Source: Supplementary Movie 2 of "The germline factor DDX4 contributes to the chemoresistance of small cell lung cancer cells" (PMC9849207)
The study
DDX4 is an RNA helicase best known from germ cells. The authors raise or remove it in cultured human small cell lung cancer lines (H69AR and SHP77) and compare the cells with matched controls.

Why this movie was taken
The text cites Movies 1 and 2 together for DDX4 overexpression, driven by the strong EF1α promoter; its control cells carry NanoLuc (LUC) instead. This one is most likely the overexpressing cells, with Movie 1 the control, but the caption does not say so. The line is probably H69AR, judged from the frame count. It is a single panel of live cells in transmitted light, with no fluorescent marker. The methods describe a 10X objective on an EVOS microscope with a CO2 incubator, one image every 30 min for about 48 h for H69AR; 96 frames would fit this. No clock or scale bar is visible in the two frames seen.

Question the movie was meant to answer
What shape do these cells have, and does their shape or behaviour change over time?

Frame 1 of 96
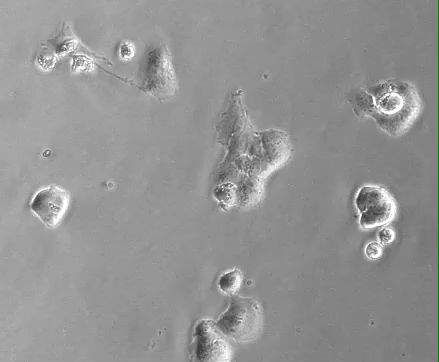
These small cell lung cancer cells, probably H69AR, are living at low density and hold very different degrees of attachment to the dish, from flat and spread to nearly round. Spreading depends on integrin adhesions and on actin pushing the edge outward, while myosin contraction and cell–cell junctions pull cells back into compact groups. Many small cell lines grow as floating clusters; H69AR is known as an adherent, drug-resistant derivative, so a mixture of islands and spread cells is plausible for it.

DDX4 is an RNA helicase that in germ cells helps regulate RNA and translation. If this is the overexpressing line, the movie asks whether forcing it on shifts that balance toward spreading, protrusion and movement. One frame without the control cannot answer this.

At the start, the central cells form a flat, cohesive island with visible borders and one tapered, ruffled extension. A cell in the upper left group sends a long, thin process to a spread neighbour, either a protrusion or a fibre left by retraction. Elsewhere, cells sit compact and refractile, and a few small round ones could be loosely attached, preparing to divide or dying; only their later behaviour will tell.

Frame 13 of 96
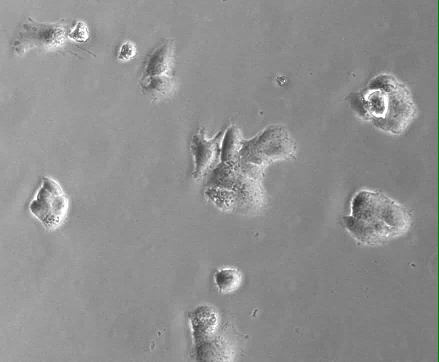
The cells are remodelling their edges and contacts faster than they are travelling: over roughly 6 h at the probable 30-min interval, most groups stay in place while their members spread, retract and rearrange. In the central island the tapered extension pulls back as its cell widens sideways, and the opposite arm compacts, then flattens again into a broad front. Such cycles fit actin-driven protrusion alternating with myosin contraction. Gaps open between the lobes, but the island stays joined at its base, so it loosens without scattering.

The compact group on the right flattens early, suggesting growing adhesion; its two small round companions vanish, either detached or incorporated. In the upper left group, the long process is lost and a cell advances away from its former neighbour with a ruffled front, leaving thin trailing strands, probably retraction fibres.

The round cells beside that group and atop the upper right island stay round throughout, making ordinary mitosis unlikely.

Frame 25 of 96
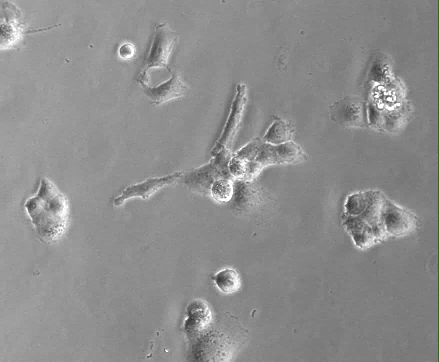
The central island is now pushing long cells outward while staying joined at its core, and it has produced two new cells. Its outer left cell narrows, becomes one bright sphere in a single interval, and in the next interval is two small, equal round cells: mitotic rounding followed by cytokinesis. The sisters flatten and elongate over the next 4 h in diverging directions, still tethered at their bases. Such shapes suggest polarised protrusion with strong adhesion at the tip, probably supported by microtubules, while junctions hold the rear. Two granular cells at the core round up instead; they could be entering mitosis or losing adhesion.

In the upper right island, the long-rounded cell finally breaks into bright beads, like apoptotic blebbing, which supports the doubt about mitosis. A neighbour spreads outward there. The pair to the upper left opens, closes and reopens a gap bridged by thin strands, so its contacts resist being pulled apart. The upper-left migrating cell moves on, trailing retraction fibres. Without the control, none of this can be assigned to DDX4.

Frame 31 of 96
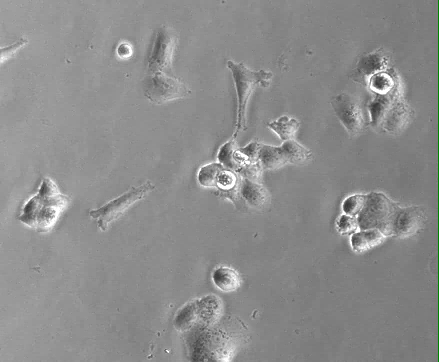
The central island is now losing a member by detachment as well as a cell that appears to be dying. Over roughly 3 h, the left sister pulls its rear free and becomes a separate, spindle-shaped cell. The cell it leaves behind recoils into a smooth, round shape, which suggests that the link had been under tension until the contact failed. The other sister broadens into a forked front while its rear thins to a strand, probably because competing protrusions pull against a lasting junction.

Of the two rounded core cells, one fragments into bright beads within about 1.5 h, favouring apoptosis over mitosis. The other stays round without dividing, so its fate is open. The flat cell below them contracts and respreads, a reversible cycle.

In the upper right island, the beaded cell stops short of fragmenting: after about 3 h its blebs draw back into one smooth, refractile body of similar size. A cortex that can retract its blebs argues against completed apoptosis, though not against later death. The right-hand group compacts on one side, where one cell begins blebbing, and spreads on the other. The upper-left pair closes its gap, so separation is not the rule.

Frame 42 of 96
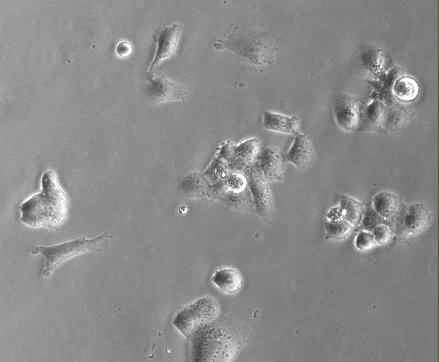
Two cells have now left the central island, and their shapes prove to be phases of movement rather than fixed states. Within about an hour the forked sister loses its rear tether, so that junction was not lasting after all; over the next few hours it flattens into a broad, thin sheet. The sister that left earlier draws its spindle into a compact fan, then elongates again while moving toward the left group. This stepwise travel probably reflects adhesion release and contraction followed by renewed actin protrusion.

The island also regains cohesion. The cell that recoiled into a sphere spreads flat again, so its rounding was reversible, and a small cell that breaks off the right arm touches it again about 3 h later. The left group compacts until its internal borders fade, probably through stronger contacts or cell overlap.

The round core cell remains undivided about 10 h after it rounded, which argues against normal mitosis; arrest or dying is possible. The right group's blebbing cell stays attached, so its death is unproven.

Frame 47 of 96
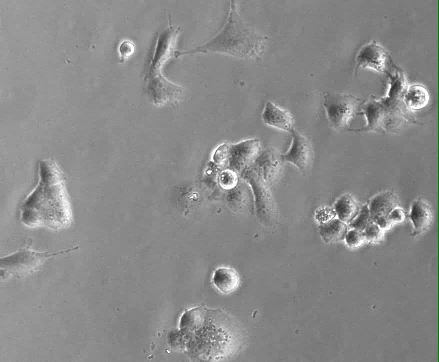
Cells at the edges of groups are now polarising and moving apart, while cells that stay inside pack more tightly. Over roughly 2.5 h, the spindle-shaped sister passes the left group without joining it: its forked front resolves into one, and it moves off trailing a long, thin tail. This fits one protrusion winning while the rear adhesion releases slowly. The other sister, now a broad sheet beside the upper-left pair, instead extends a tapered process that reaches its neighbour, so contacts form as well as break. The two products of one division thus behave very differently within the same dish.

In the right group, the outermost cell separates within about an hour as an adjoining cell rounds up, probably recoiling from a lost link. The granular, blebbing cell stays at the margin, perhaps squeezed out. The upper right island stretches into strand-bridged gaps.

The central island's left cell fades to a faint patch, either extremely thin or lysing; the round core cell still has not divided. Below, small cells sink into the large flat cell's outline, and overlap or engulfment cannot be distinguished.

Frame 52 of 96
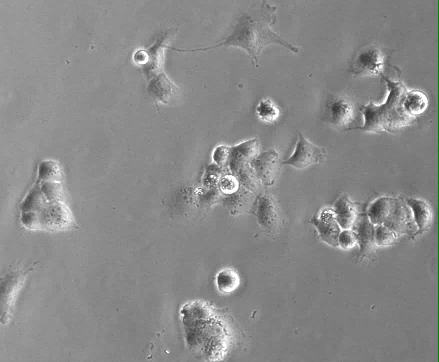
The cells are breaking single tethers abruptly while the crowded right-hand group spreads and rejoins. The small cell at the tip of the central island's right arm keeps its thin link for about 2 h, then within one interval becomes a separate, granular sphere. Its former partner broadens into a polygon with a new front facing away from the island, probably as released tension lets it repolarise. The sphere may be recoiling, entering mitosis or dying. Below, the island's long cell also shortens and pulls its rear out of the core.

In the right group, small refractile cells flatten and the outermost cell regains contact, so its separation was temporary. The left group's internal borders reappear, showing that its cells had not fused.

The broad sister grows new arms while its process thins but holds. The upper cell of the pair it touches leans toward the small round cell that has sat beside the pair since the start, and within one interval that cell rests on the pair, probably pulled there by the new contact. At the bottom, a small cell rounds up on the large cell's rim, deforms and loses its outline as the large cell contracts; engulfment, overlap and lysis all remain possible. The round core cell still has not divided.

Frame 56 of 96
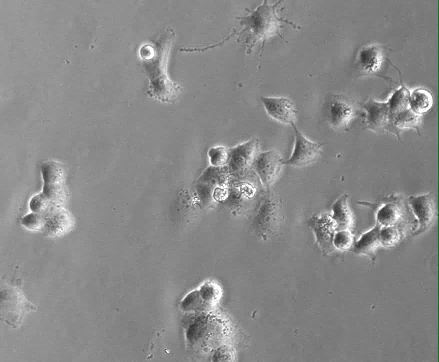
Several uncertain cell fates become clearer over about 2 h. The sphere thrown off the central island's right arm flattens within one interval, and its former partner's thin process meets it again, so it was recoiling, not dividing or dying. The long-rounded core cell stretches into a granular bar, then gives two bright, lumpy bodies. This could be a very delayed, abnormal division, but the blebbed surfaces also fit apoptotic fragmentation; whether the bodies spread should tell.

Contraction now dominates elsewhere. The broad upper-left cell draws into a star with spiky retraction fibres, while its long process turns beaded and breaks from the neighbour, probably as its cytoskeletal support fails under tension. The right group opens a central gap whose bridging strand snaps, and the left group bulges into separate lobes.

At the bottom, a small cell reappears intact on the large cell's rim, favouring overlap over lysis or lasting engulfment, and the nearby free round cell comes to rest against it.

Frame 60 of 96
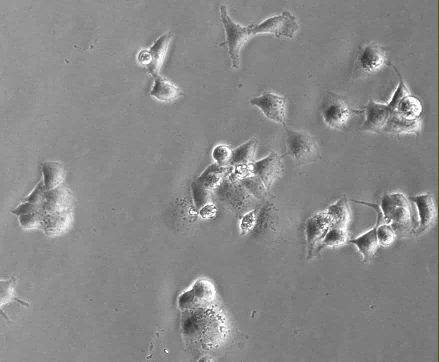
A cell completes a rapid division here: the star-shaped sister near the upper-left pair becomes a bright sphere, then two equal round cells within the next interval, and the daughters respread into elongated, still-touching cells over about another hour. This fits mitotic rounding, when adhesions are dismantled and cortical tension rises, followed by cytokinesis and renewed adhesion. It corrects my last note: the spiky star and broken process were probably part of rounding for mitosis. This cell was itself born from the central island's division about 20 h earlier, so long-range crawling and repeated shape change did not stop it from cycling. Its spindle-shaped sister, at the left edge of the field, now draws into a similar star with a few thin arms.

The two lumpy core bodies move apart but remain compact and beaded, one briefly tapering, while another granular body appears in the core. This leans toward dying cells, without proving apoptosis.

The upper-left pair narrows to a thin link as both cells compact; its round companion deforms and rounds again without dividing. The left group's round cells flatten into angular members, so their rounding was reversible. In the right group, thin processes again reach across the gap, while the lower-left cell retracts onto straight fibres.

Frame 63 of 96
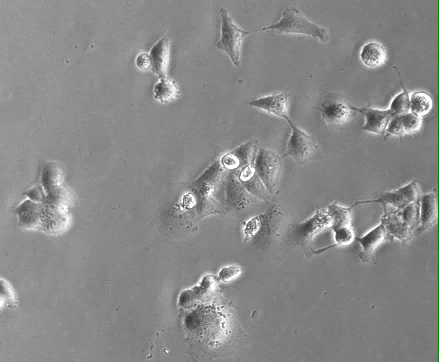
The new daughters are parting by crawling in opposite directions. Their broad contact thins to a strand within one interval, then one daughter flattens and lengthens away over the next hour; the strand could be a late cytokinetic bridge or a stretched adhesion.

Two more cells round up as if for mitosis. At the left edge, the spindle-shaped sister of the cell that just divided goes from a thin-armed star to a bright sphere in one interval, within about 2 h of its sister's rounding, and begins to flatten about an hour later, partly out of view. The cell above the upper right island drops its long process and becomes a bright sphere in a single interval, leaving the process on the island side. Recoil is possible for both until they divide or respread. The lower cell of the upper-left pair rounds instead with a persistently blebbed surface, suggesting cortical contraction or dying.

In the central island, the living cells flatten and tighten their shared borders while the lumpy core body condenses into a smooth, refractile oval and the round upper cell shrinks. Neighbours are probably closing around dying cells, though engulfment is unproven.

The right group's process finally bridges its gap as a cell below it rounds onto a retraction fibre. At the bottom, a refractile cell emerges from the cluster, by sliding out or dividing.

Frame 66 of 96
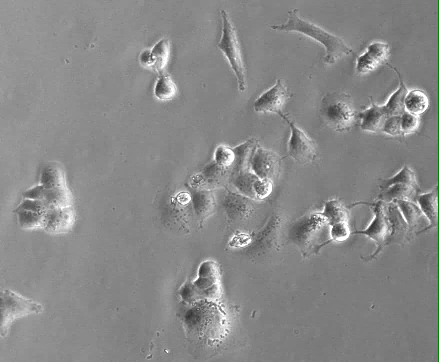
The cell above the upper right island is probably dividing. It stays spherical for at least about an hour, then in one interval lengthens into a blebbed, two-lobed body. This fits cytokinesis and supports mitotic entry over recoil, although two daughters are not yet distinct. The earlier daughters complete their separation: their strand snaps within about an hour, and both become long and narrow, as expected when a restraining link is lost and polarised protrusion continues. At the left edge, the cell that rounded there respreads with two diverging arms, which could be one forked cell or two daughters.

The lumpy core bodies shift toward the central island's edges and become rounder and smoother, rather than breaking up or disappearing. This weakens my account of dying cells being enclosed; neighbours may be squeezing them outward, alive or not. The lower cell of the upper-left pair also loses its blebs, so its cortical activity was reversible.

In the right group, the lower-left cell pulls into a star while its thin contact with the round cell stretches but holds. At the bottom, the refractile cell rejoins its cluster, but another rounded cell had stayed in its place. More small bodies are now distinguishable there than the two seen before it emerged, so division or the unmasking of a hidden cell fits better than sliding alone.

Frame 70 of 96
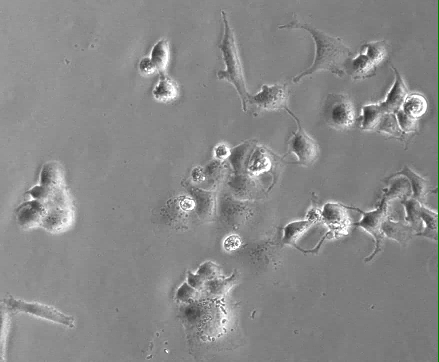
The division above the upper right island is now convincing: the two-lobed cell resolves into two adjacent round cells within an interval or so, and both persist for the remaining 1.5 h. At the left edge, the two diverging arms become two separate elongated bodies joined at one end, so the second of the central island's sisters has probably divided too, about 2 h after the first. The earlier daughters keep changing shape. One pulls into a broad crescent and sends out a new arm, while the other, nearer the upper-left pair, extends its lower end to touch a neighbour, so separation does not prevent new contacts.

Several rounded cells look more like dying ones. In the right group, the cell on the retraction fibre stays smooth until the last interval, then erupts into bright blebs, probably as its cortex contracts violently; apoptosis is likely but unproven. The cell beside it arches around a gap under tension.

In the central island, the round body at the right margin lengthens, and a lumpy body then lies over its flat neighbour. If these are the same body, inward movement contradicts my suggestion of squeezing outward; overlap or engulfment is possible. The upper round cell shrinks, favouring death over delayed mitosis.

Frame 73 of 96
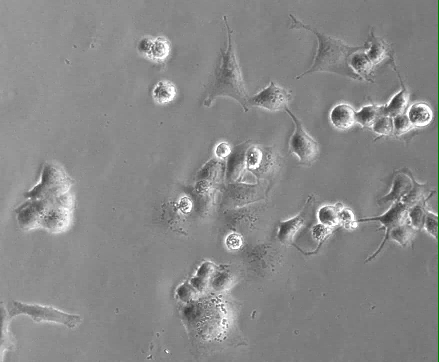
Cells in several groups are losing spread contacts and rounding, but probably for different reasons. The cell left of the upper right island stays flat for about an hour, then becomes a smooth sphere within one interval, still joined to the island by a narrow neck. This fits mitotic entry; recoil remains possible until it divides or respreads. The daughters above it become angular and put out thin processes, strengthening the case for a completed division.

In the right group, the blebbing cell swells into large blebs, then shrinks to a compact body, which favours apoptosis. The neighbouring contact toward the spindle-shaped cell breaks, while a process on the other side is drawn taut. Farther right, cells spread and largely close their gap. The upper-left pair separates, and both cells round and roughen.

The earlier daughters instead broaden; the crescent's arm briefly touches a neighbour, then withdraws. In the central island, a granular body shifts inward over flat cells, supporting overlap or engulfment over extrusion.

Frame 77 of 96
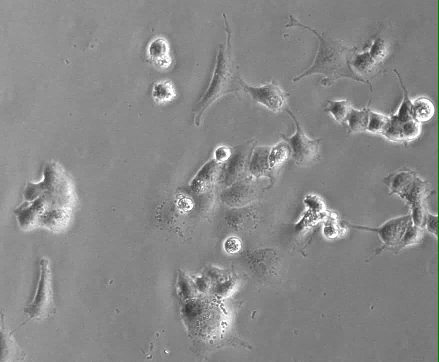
The rounded cell at the left end of the upper right island is dividing, which settles its rounding as mitotic. It stays spherical for about another half hour, becomes two abutting cells within one interval, and the daughters flatten into angular members of the chain over the next hour, adding one cell to the row. The sphere at the other end still does not divide.

In the right group, the spindle-shaped cell contracts toward its rounded neighbours, then blebs with them and collapses into a granular mass, probably through strong cortical contraction; death is likely but unproven. The remaining attached cells reopen a gap and withdraw a lower process.

The bottom-left elongated cell, one of the probable daughters at the edge, repolarises: a new arm extends before the old one withdraws, turning its axis by nearly a right angle within about an hour. A thin tether to the other daughter holds, so it swings about a contact it has kept.

In the central island, neighbours close a gap as the granular body moves outward and elongates at the margin. This weakens my engulfment reading; it may be a living cell respreading. The small bottom cells also flatten.

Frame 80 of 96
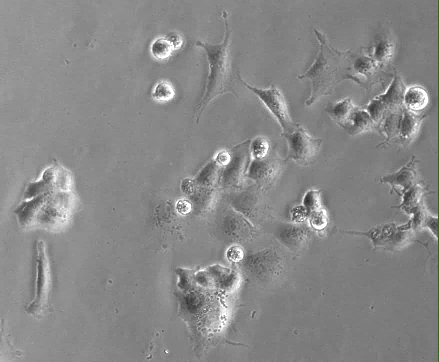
The right group's collapsed mass is sorting into cells with different fates, so my reading of collective death was too broad. Within about 1.5 h it resolves into one smooth cell, one dark granular sphere and one bright cell that loses most of its blebs, while a flat cell spreads beside them. Contraction was therefore partly reversible; the granular sphere is the likeliest to be dying.

In the upper right island, cells flatten and the row thickens into a broader sheet with new spiky edges, probably as adhesions grow. The sphere at its end stays round and undivided.

In the central island, the elongated granular body rounds up at the upper margin, weakening last note's idea that it was respreading. A second granular body stands out at the left margin, which fits sliding outward or extrusion.

The crescent-shaped daughter of the earlier division extends a lower arm, then withdraws its long upper one within an interval. The pair born above the upper right island turns its thin link into close contact, while the bottom-left cell loses its tether and lengthens toward the left group.

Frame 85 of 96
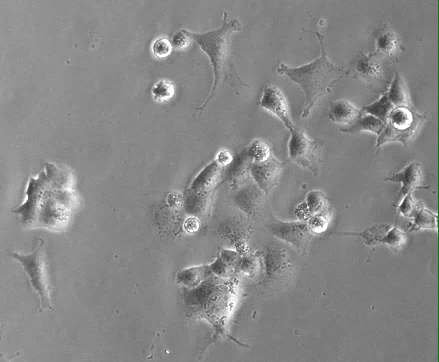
The attached cells keep exchanging broad contacts for thin tethers over about 2.5 h, while rounded cells ride loosely on or beside them. The undivided sphere at the upper right island's end moves over its flat neighbours within the last interval; so abrupt a shift suggests weak anchorage, and its long rounding argues against normal mitosis. Beneath it, the cells keep spreading at pointed corners, while the leftmost member rounds onto a narrow link.

Farther right, cells contract into compact bodies joined by strands, probably as tension stretches lasting adhesions.

The central island's upper granular body moves outward to a neighbouring pair, then returns within about 1.5 h, so its position reveals neither extrusion nor engulfment. The sphere above the bottom cluster collapses into a small beaded mass in one interval, which favours death.

The bottom-left spindle widens into a forked front. The daughter nearer the upper-left spheres, not the crescent-shaped one, reaches with a new arm to the small granular body beside the upper sphere, probably the upper-left pair's former round companion. The left group's round upper cell also flattens into its neighbours.

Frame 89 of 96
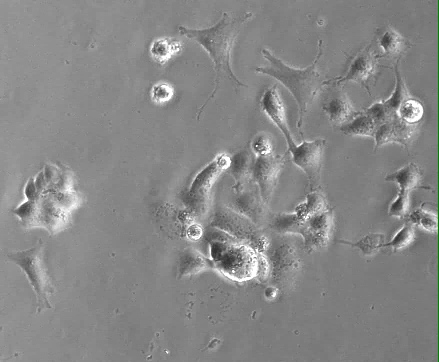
The large flat cell at the bottom loses its hold on the dish and recoils into the cluster. Its lower edge draws into arcs and a thin stalk ending in a Y over about 1.5 h, then within one interval the stalk breaks and the cell collapses into a thick, refractile mass. Actomyosin tension probably exceeded its remaining adhesions. The adherent end of the stalk stays on the dish and shortens into a tiny body at the site of the Y, and granular material stays where the cell lay, probably shed residue. Mitotic rounding or dying are alternatives for the main cell, to be judged by division, respreading or fragmentation. A neighbouring small cell spreads into a fan but stays joined by a narrow neck, and a small round body of unknown origin appears nearby.

In the group to the right of the island, the bright sphere flattens within one interval and then broadens, so its rounding was reversible without division.

The small granular body between the upper-left sphere and the nearer daughter becomes beaded and ends against the sphere, favouring death; the daughter loses contact with it. The upper right island's sphere, still undivided, slides to its margin as the leftmost cell respreads. Gaps reopen between lobes in the left group.

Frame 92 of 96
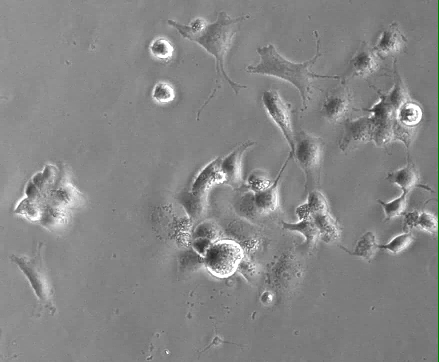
The large bottom cell completes its rounding: within one interval the refractile mass becomes a smooth sphere, and it keeps that shape for about another hour without dividing. The smooth outline makes fragmentation less likely, but mitotic entry and plain loss of adhesion both remain possible; in HeLa cells, partial loss of adhesion is enough to make interphase cells round (PMC10165398). Beside it, a small bright sphere loses its sharp rim in one interval and becomes a granular mass, probably by dying.

In the central island, a flat upper cell contracts inward, while one lasting adhesion to the neighbouring pair stretches into a straight tether, a sign of tension. The granular body travels with it, probably carried on its surface. A cell to its left instead pushes out a pointed arm, and the group to the right compacts.

The beaded body leaves the upper-left sphere and moves along the nearer daughter's arm, so that contact has been regained; surface transport is plausible, engulfment unproven. The tiny piece severed from the large cell's stalk puts out three thin processes within about 1.5 h, so this cut-off cytoplasm still has a working cytoskeleton. The upper right sphere still has not divided.

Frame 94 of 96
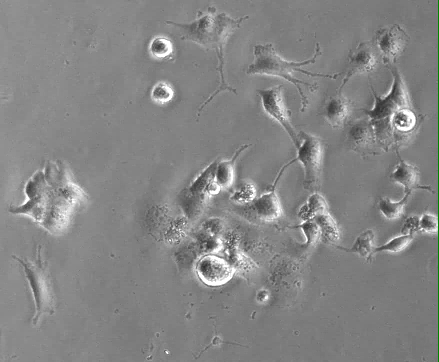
The large rounded cell at the bottom is shifting off its neighbours without dividing. It becomes egg-shaped, then within one interval sits at the cluster's outer edge as a slightly smaller oval, exposing cells it had covered. Weak anchorage explains this move well, but later mitosis or death is still possible.

In the central island, the straight tether becomes curved within one interval, suggesting that tension has eased. The granular body separates from the flat cell, so any attachment to its surface was temporary. A bright beaded body to the left condenses into a small smooth sphere, probably a dying cell or fragment.

The beaded body on the daughter nearer the upper-left spheres moves onto the cell body and loses its bright rim, which fits flattening or engulfment. That daughter's lower strands now share one forked stem, while the edge of its sister, the former crescent, retreats between thin branches, probably held by tip adhesions.

Spreading resumes elsewhere: the left group flattens its round lobes and extends a pointed arm, and a cell above the upper right island reaches a neighbour.

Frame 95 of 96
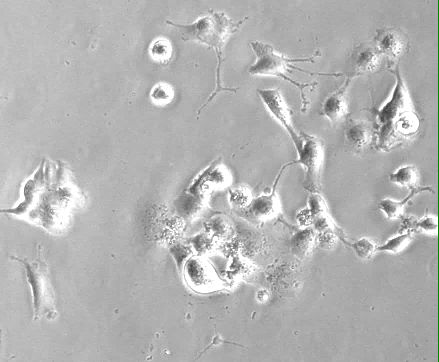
The large rounded cell at the bottom is regaining shape rather than dividing: within one interval its oval becomes a teardrop whose tapered tail reaches the granular cell beside it. A single dark, nucleus-like region in the broad end and the renewed polarity favour lost adhesion over mitosis, although the tail could be a stretched contact rather than new protrusion.

Elsewhere contraction dominates, though stronger halos in this much brighter frame exaggerate the rounding. In the central island, the upper cell withdraws its long process, leaving a faint dotted track that is probably membrane residue, and bulges against its flat neighbour. The tethered cell instead meets the group to its right through a thin strand.

The upper right island narrows, its lower-left cell pulls away, and the arm it held toward the compact cell on its left is withdrawn. That compact cell keeps its own process up to the newborn pair, so it changes partners without being cut loose. The island's sphere remains undivided.

The left group's pointed arm lengthens outward, while the branching sister's body contracts further and its branches hold, supporting tip adhesion.

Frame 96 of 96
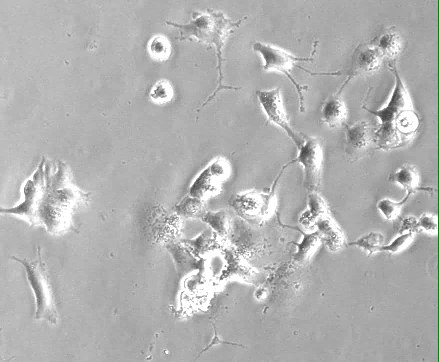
The large rounded cell at the bottom is now probably dying. Within one interval its smooth teardrop breaks into a heap of bright blebs, with one rounded part still visible. Such violent blebbing fits actomyosin squeezing a weakened cortex, as in apoptosis, though earlier blebbing cells here sometimes recovered. This overturns my last note's idea that it was regaining shape; the tail was more likely a stretched contact. Its neighbours flatten and open gaps, perhaps because its pull or cover is gone.

In the central island, the granular body now lies against or over the tethered cell, with overlap likelier than engulfment. That cell's strand to the right-hand group lengthens but holds, while its partner there becomes angular. The upper right island's lower cell extends a new process beneath its still undivided sphere.

Over the movie, cells switch between spread, elongated and round states, with some divisions and probable deaths; without the control, none of this can be credited to DDX4.

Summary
These cells set their shape by balancing adhesion and actin-driven protrusion against myosin contraction and pull from neighbours. Times assume 30 min per frame. At the start, compact islands and a few round or spread cells sit far apart. At about 8 h a cell of the central island rounds and divides; its two sisters crawl out and lose their last tethers at about 14.5 and 16 h. One settles beside the upper-left pair and divides at about 28 h, some 20 h after its birth; the other crosses to the left edge, rounds at about 30 h and probably divides too. Two further divisions, at about 31–33 h and 36–38 h, add cells at the upper right island. Other rounded cells respread without dividing, bleb and shrink, or stay round for many hours. In the last 4 h, the large bottom cell loses adhesion, rounds up and finally blebs, probably dying, while many neighbours contract onto thin processes.

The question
The movie answers the descriptive question clearly, but cannot say whether DDX4 is responsible. The cells have no single shape: flat islands, spindles, fans, stars and spheres coexist, and individual cells switch between them. Over time they cover more of the dish (about 17–19% early, 29–35% late) and their outlines become less compact: outlined area as a share of its convex hull falls from about 0.85 to 0.67. Part of that fall comes from groups joining through strands. In Movie 1, the likely but unstated control, coverage rises only from about 11–12% to 16–17%, compactness stays near 0.88, and most cells keep their places; yet one of its clusters also grows several long arms, so arms are not unique to this movie. Scattering is incomplete here, because the left group stays cohesive and contacts re-form. One field per condition, of unlike starting density, cannot assign the difference to DDX4, and the last two frames are brighter, which exaggerates late rounding.

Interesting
First, the daughters of the 28 h division end with long, branched processes (frames 85–96). Small cell lines are known to grow axon-like protrusions that help them migrate (PMC6940020), but here retraction may leave arms pinned at their tips. I am moderately sure of the latter; imaging tubulin, actin and paxillin live would test it.

Second, a cell on the upper right island is round from frame 1, blebs violently at about 11.5–14.5 h, then becomes a smooth sphere that lasts undivided to the end and shifts position. Its recovery from blebbing suggests that it was alive then; later it could be arrested, dead or poorly adherent. I am confident it is not in normal mitosis; a DNA label, a viability dye and a caspase reporter would separate the others.

Third, when the large bottom cell recoils, its Y-ended stalk snaps (frames 88–89), and the piece left on the dish grows three thin processes (frames 90–96). It is probably a nucleus-free fragment with a working cytoskeleton. My confidence is fairly high because its origin can be followed; DNA and membrane labels would confirm it.

